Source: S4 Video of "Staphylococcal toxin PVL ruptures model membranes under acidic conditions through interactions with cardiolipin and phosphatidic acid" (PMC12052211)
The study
The authors examine how Panton-Valentine leukocidin (PVL), a two-component pore-forming toxin, acts on human macrophages, and which host lipids, receptors and organelles matter. They use cultured THP-1 monocytes differentiated into macrophages with PMA, including CRISPR knockouts.

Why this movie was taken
It belongs to a set comparing untreated wild-type, PVL-treated wild-type and PVL-treated knockout cells. Here the cells are THP-1 macrophages lacking SGMS1 (sphingomyelin synthase 1), knockout clone 2, treated with PVL (62.5 ng/ml in the matching figure). Single panel, widefield live imaging with a 10x objective: grey is bright-field; red is LysoTracker Red, which labels acidic organelles such as lysosomes; blue (cyan in the overlay) is Draq7, a DNA stain that enters only cells whose plasma membrane has lost integrity. One frame every 15 min; the printed clock (apparently h:min) runs from 00:00 to 04:00. The white scale bar has no printed length; the matching figure's bar is 50 µm.

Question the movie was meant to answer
In macrophages lacking SGMS1, how do the LysoTracker Red and Draq7 signals behave over time with PVL present?

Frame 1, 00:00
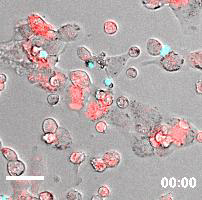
These THP-1 macrophages keep their lysosomes acidic by pumping protons inward, and LysoTracker Red, a weak base, collects there; losing the signal would mean a lost pH gradient or ruptured lysosomes. Draq7 reports a separate failure: it reaches DNA only once the plasma membrane is breached. From other work, PVL's LukS subunit docks on C5a receptors of human phagocytes, then assembles with LukF into an eight-subunit pore. SGMS1 makes sphingomyelin from ceramide at the Golgi, supplying the plasma membrane and endolysosomal system, so its loss could alter toxin binding, pore assembly, trafficking or membrane repair. The experiment asks whether lysosomes lose their acidity, whether the plasma membrane fails, and in which order.

At the start, most cells exclude Draq7 and many hold LysoTracker, so acidic compartments and surface membranes are largely intact. Loading is uneven: clustered cells carry dense signal, while several thinly spread cells and some round ones have little, probably reflecting differences in lysosome content, differentiation and cell thickness. Only a handful of compact nuclei or remnants are Draq7-positive, some wedged against intact neighbours. These are probably background deaths from culture, though exactly when toxin was added is not stated. They set the baseline for counting new deaths.

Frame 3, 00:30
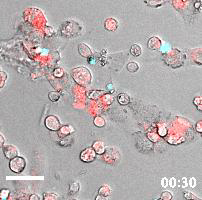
Thirty minutes in, the SGMS1-knockout macrophages still act like living cells: they hold their lysosomal pH gradients, exclude Draq7 and keep moving. LysoTracker stays strong in most loaded cells, and Draq7 still marks essentially the original dead remnants, with no clear new death away from the field edges. Exclusion shows only that membranes block this dye; a few repaired or ion-conducting PVL pores could go unnoticed.

The cytoskeleton is active. One loaded cell pulls in its trailing process and joins a neighbouring pair within 15 min, while a small bright cell crawls over a spread neighbour, whose visible footprint shrinks over both intervals. Such retraction could be ordinary motility or early toxin stress; the lack of Draq7 entry favours a reversible shape change so far. One loaded, spread cell below the upper cluster narrows and loses much of its LysoTracker area, but its changing shape makes lysosomal failure uncertain. Without the wild-type movie, this cannot yet be called protection.

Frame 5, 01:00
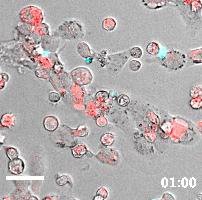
After an hour, the knockout macrophages still keep Draq7 out: every clear Draq7 signal belongs to a remnant already marked at 00:30, and the small central one fades, probably as its DNA degrades or drifts out of focus. Densely loaded cells also keep strong LysoTracker, so their proton gradients persist. Several thin spread cells look paler, but dim signal rose across the field at 00:45 before falling, so an imaging change could explain this. The same caution applies to the possible lysosomal loss I noted earlier.

Actin-driven movement continues. In the lower trio, two rounded cells pull away from their spread partner, one still joined to it by a thin strand, while a spread cell nearby flattens further and an elongated cell in the central cluster rounds up. Dark granules or small protrusions stand out along several spread cells' margins; these could be ruffles, vesicles or early membrane stress, though sharper focus may contribute. Sublethal pores remain possible.

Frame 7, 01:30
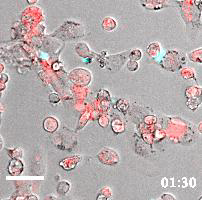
After ninety minutes with toxin, the knockout macrophages still hold both barriers: no new nucleus clearly takes up Draq7, and LysoTracker stays strong in most loaded cells, so plasma membranes and lysosomal proton gradients are broadly intact. They also keep their motility, which needs ATP and a working cytoskeleton. The small bright cell that had been crawling over its spread neighbour stretches out and reaches the central cluster. In the lower trio, one freed round cell moves close to that cluster, while the other loses its strand and becomes pointed. The spread cell beside the upper cluster extends toward it.

One possible exception is a lumpy, LysoTracker-poor, Draq7-negative cell below a loaded neighbour, where two loaded cells sat at 01:00. It may be losing lysosomal acidity and blebbing before its membrane fails, but cells shift and a loaded one appears nearby by 01:15, so identities are uncertain. The dark marginal granules persist without Draq7 entry, arguing against imminent lysis.

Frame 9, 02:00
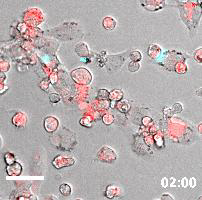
Two hours in, the SGMS1-knockout macrophages still keep their membranes closed to Draq7 and their lysosomes acidic. No nucleus is clearly newly stained. The small central remnant looks whiter where cells crowd around it, but its Draq7 tint does not rise, so bright refraction between the cells is likelier than a new death. LysoTracker persists in most loaded cells; along the elongated cell in the upper cluster it breaks into separate patches as small loaded cells shift over it, so the change probably reflects movement rather than lysosomal rupture.

The lumpy, LysoTracker-poor cell I suspected of dying probably leaves its neighbour, rounds up and crawls to the large loaded cell, its granular part in front and a smooth, pale bulb behind. That weakens my reading of imminent failure, though the bulb could be a large bleb and its identity is uncertain across 15-min gaps. Elsewhere, a tailed loaded cell rounds up against a granular spread cell, and another joins the central cluster. Such sustained crawling means any PVL pores present have not yet stopped ATP-dependent actin work.

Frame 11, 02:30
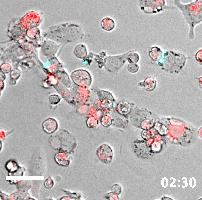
Two and a half hours in, the knockout macrophages remain sealed and motile, as expected if PVL has made too few lasting pores to collapse their ion balance and ATP supply. Draq7 still marks only the old remnants. The small central signal stays faint as cells rearrange over it, and the largest remnant, wedged between two cells, dims to roughly half within 15 min, probably from DNA breakdown, dye fading or focus.

A loaded cell leaves the central cluster, tethered by a thin strand at 02:15, and by 02:30 crawls free with a short tail. Another travels to the field edge trailing a process, both keeping LysoTracker. The lumpy cell I suspected of dying draws in much of its pale bulb by 02:15 and then probably squeezes between the lower cluster and the large loaded cell, still Draq7-negative, so death looks less likely.

Several thin spread cells lose LysoTracker haze, and the tint of the cell-free background falls too. A field-wide imaging change therefore explains most of this dimming; a small lysosomal deacidification could hide within it, but densely loaded cells argue against general collapse.

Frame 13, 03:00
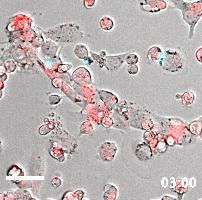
At three hours the knockout macrophages mostly still have working membranes and lysosomes, and LysoTracker stays strong in loaded cells. A faint LysoTracker haze returns in several thin spread cells, so the dimming I noted at 02:30 was more likely focus or imaging fluctuation than lasting deacidification. Draq7 marks the old remnants, plus a weak new spot in the small round cell beside the central remnant, whose outline has blurred since 02:45. That could be a fragment of dead DNA taken up or overlapping, or the cell's own nucleus starting to stain.

Motility remains vigorous. The freed, tailed cell crawls steadily away from the central cluster, covering about 50 µm in 30 min if the bar is 50 µm, while another loaded cell joins the large one. Along the elongated cell, a compact loaded patch stretches out as small cells shift, consistent with rearrangement rather than lysosomal leakage.

One cell needs watching. Left of the lower spread cell, a macrophage that was smooth and round through 02:45 becomes, by 03:00, an oval body beside a cluster of bubble-like protrusions. This could be blebbing driven by actomyosin or pore-induced swelling, or overlap with an arriving cell; without Draq7 entry it is not a confirmed death. The granular spread cell beside the lower cluster also rounds up, still sealed.

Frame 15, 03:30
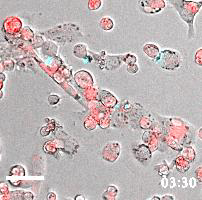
At three and a half hours, most of the SGMS1-knockout population still holds its plasma membranes and lysosomal pH gradients, with LysoTracker strong in loaded cells. The exception is the small round cell beside the central remnant: the Draq7 spot within its outline becomes distinct at 03:15 and remains at 03:30, separate from the remnant. It is a candidate first death, but an engulfed or overlying fragment of dead DNA would look the same. The older wedged remnant keeps fading. The brightest cell of the upper cluster rounds into a smooth sphere yet keeps its signal, so it changes shape without detectable lysosomal failure.

The macrophage I flagged at 03:00 bubbles more extensively by 03:15, then becomes a smaller round body beside a ragged cluster by 03:30. A LysoTracker-bright core persists within the cluster, so some lysosomes are still acidic while it blebs. This persistence makes overlap with an arriving cell less likely. Fragmentation with Draq7 still excluded would suit apoptosis-like blebbing, with cortical actomyosin squeezing the cell, better than open lysis, though reversible blebbing or a sublethal pore effect remains possible.

Elsewhere, cells keep crawling. A small cell leaves the lower cluster and becomes crumpled with short processes, while two loaded cells meet nearby.

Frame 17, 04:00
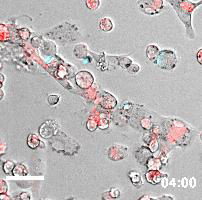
By four hours, the SGMS1-knockout population still largely holds its two barriers: most nuclei exclude Draq7, and densely loaded cells keep LysoTracker. Signal drops across the field between 03:45 and 04:00, along with the background tint, so imaging probably explains much of this general dimming. Several cells still crawl: the pair below the large loaded cell travels together with its acidic signal intact. The granular cell I saw round up does not clearly widen again.

The bubbling macrophage is the clearest injury. It stays ragged at 03:45 with LysoTracker in its core, then becomes a pale, frothy sphere about 22 µm across, if the bar is 50 µm, against about 19 µm before it bubbled. Its LysoTracker falls to background, further than in the earlier dim frames. This corrects my leaning toward apoptosis-like fragmentation: swelling suggests failed volume control, perhaps through ion-conducting pores, with lysosomal acidity lost while Draq7 is still excluded. The small crumpled cell near the lower cluster is now a compact, knobbly body, also Draq7-negative.

The wedged remnant overlaps the near side of its granular neighbour, as it already did at 03:45, but its Draq7 is the weakest so far. That fits a fading corpse under or against a shape-changing cell, not a new breach. The Draq7 spot beside the central remnant persists weakly and remains the one possible new death.

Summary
These THP-1 macrophages rely on two barriers: a plasma membrane that excludes Draq7, and proton pumping that traps LysoTracker in acidic organelles. PVL is known from other work to dock on C5a receptors and form pores (PMC5308273). Losing SGMS1 limits sphingomyelin synthesis, which could change toxin binding, pore assembly, trafficking or repair.

At 00:00, Draq7 marked only a few dead remnants, and LysoTracker loading was uneven. Densely loaded cells kept LysoTracker while cells crawled, spread and rounded, so ion balance and ATP supply were probably adequate. Dips at 02:15 to 02:30 and at 04:00 came with loss of background tint, and the first partly reversed by 03:00, favouring an imaging change over deacidification.

Injury was rare. One macrophage below the upper cluster bubbled from 03:00, kept an acidic core until 03:45, and by 04:00 was a swollen, frothy, LysoTracker-poor sphere still excluding Draq7. From 03:00, a small new Draq7 spot appeared within the outline of a round cell beside the central remnant, a possible first death.

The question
With PVL present, most SGMS1-knockout macrophages kept both barriers for four hours. LysoTracker area was still about four fifths of its starting value at 03:45, before the field-wide dip at 04:00. Total Draq7 area fell as old remnants faded; the spot beside the central remnant was the only candidate addition away from the field edges.

The study's companion movies give the comparison. In PVL-treated wild type, LysoTracker area fell by more than three quarters within an hour, many cells became pale and swollen, and Draq7-positive spots rose from 2 to about 40 by 04:00. Untreated wild type and the other SGMS1 clone with PVL showed no such rise. These single fields therefore support protection by SGMS1 loss, though display settings differ and small lysosomal losses could be missed. Too few cells died here to order lysosomal and membrane failure across the population.

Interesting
1. The frothy macrophage (03:00 to 04:00) swelled and lost LysoTracker before any Draq7 entry, resembling the pale, swollen cells of PVL-treated wild type. Ion-conducting pores may upset volume control first, or its vacuoles may be endocytic. Confidence is moderate for the sequence, low for the cause. Test with calcium or potassium sensors, a dextran tracer, labelled PVL and longer imaging.

2. A Draq7 spot appeared in the small round cell beside the central remnant from 03:00. The cell may have been breached, or may have engulfed or overlain dead DNA. If it is efferocytosis, these cells can still clear corpses under toxin. Confidence is low. Test with confocal stacks, pre-labelled corpses and cytochalasin D.

3. Separate clusters became a nearly continuous chain by 03:00, with small loaded cells crawling over elongated ones. Spread cells may guide motile ones by adhesion or chemoattractants. Confidence is moderate that the chain formed, low that it is directed or related to toxin or SGMS1. Test by tracking cells in untreated and wild-type cultures, with integrin or chemokine-receptor blockade.

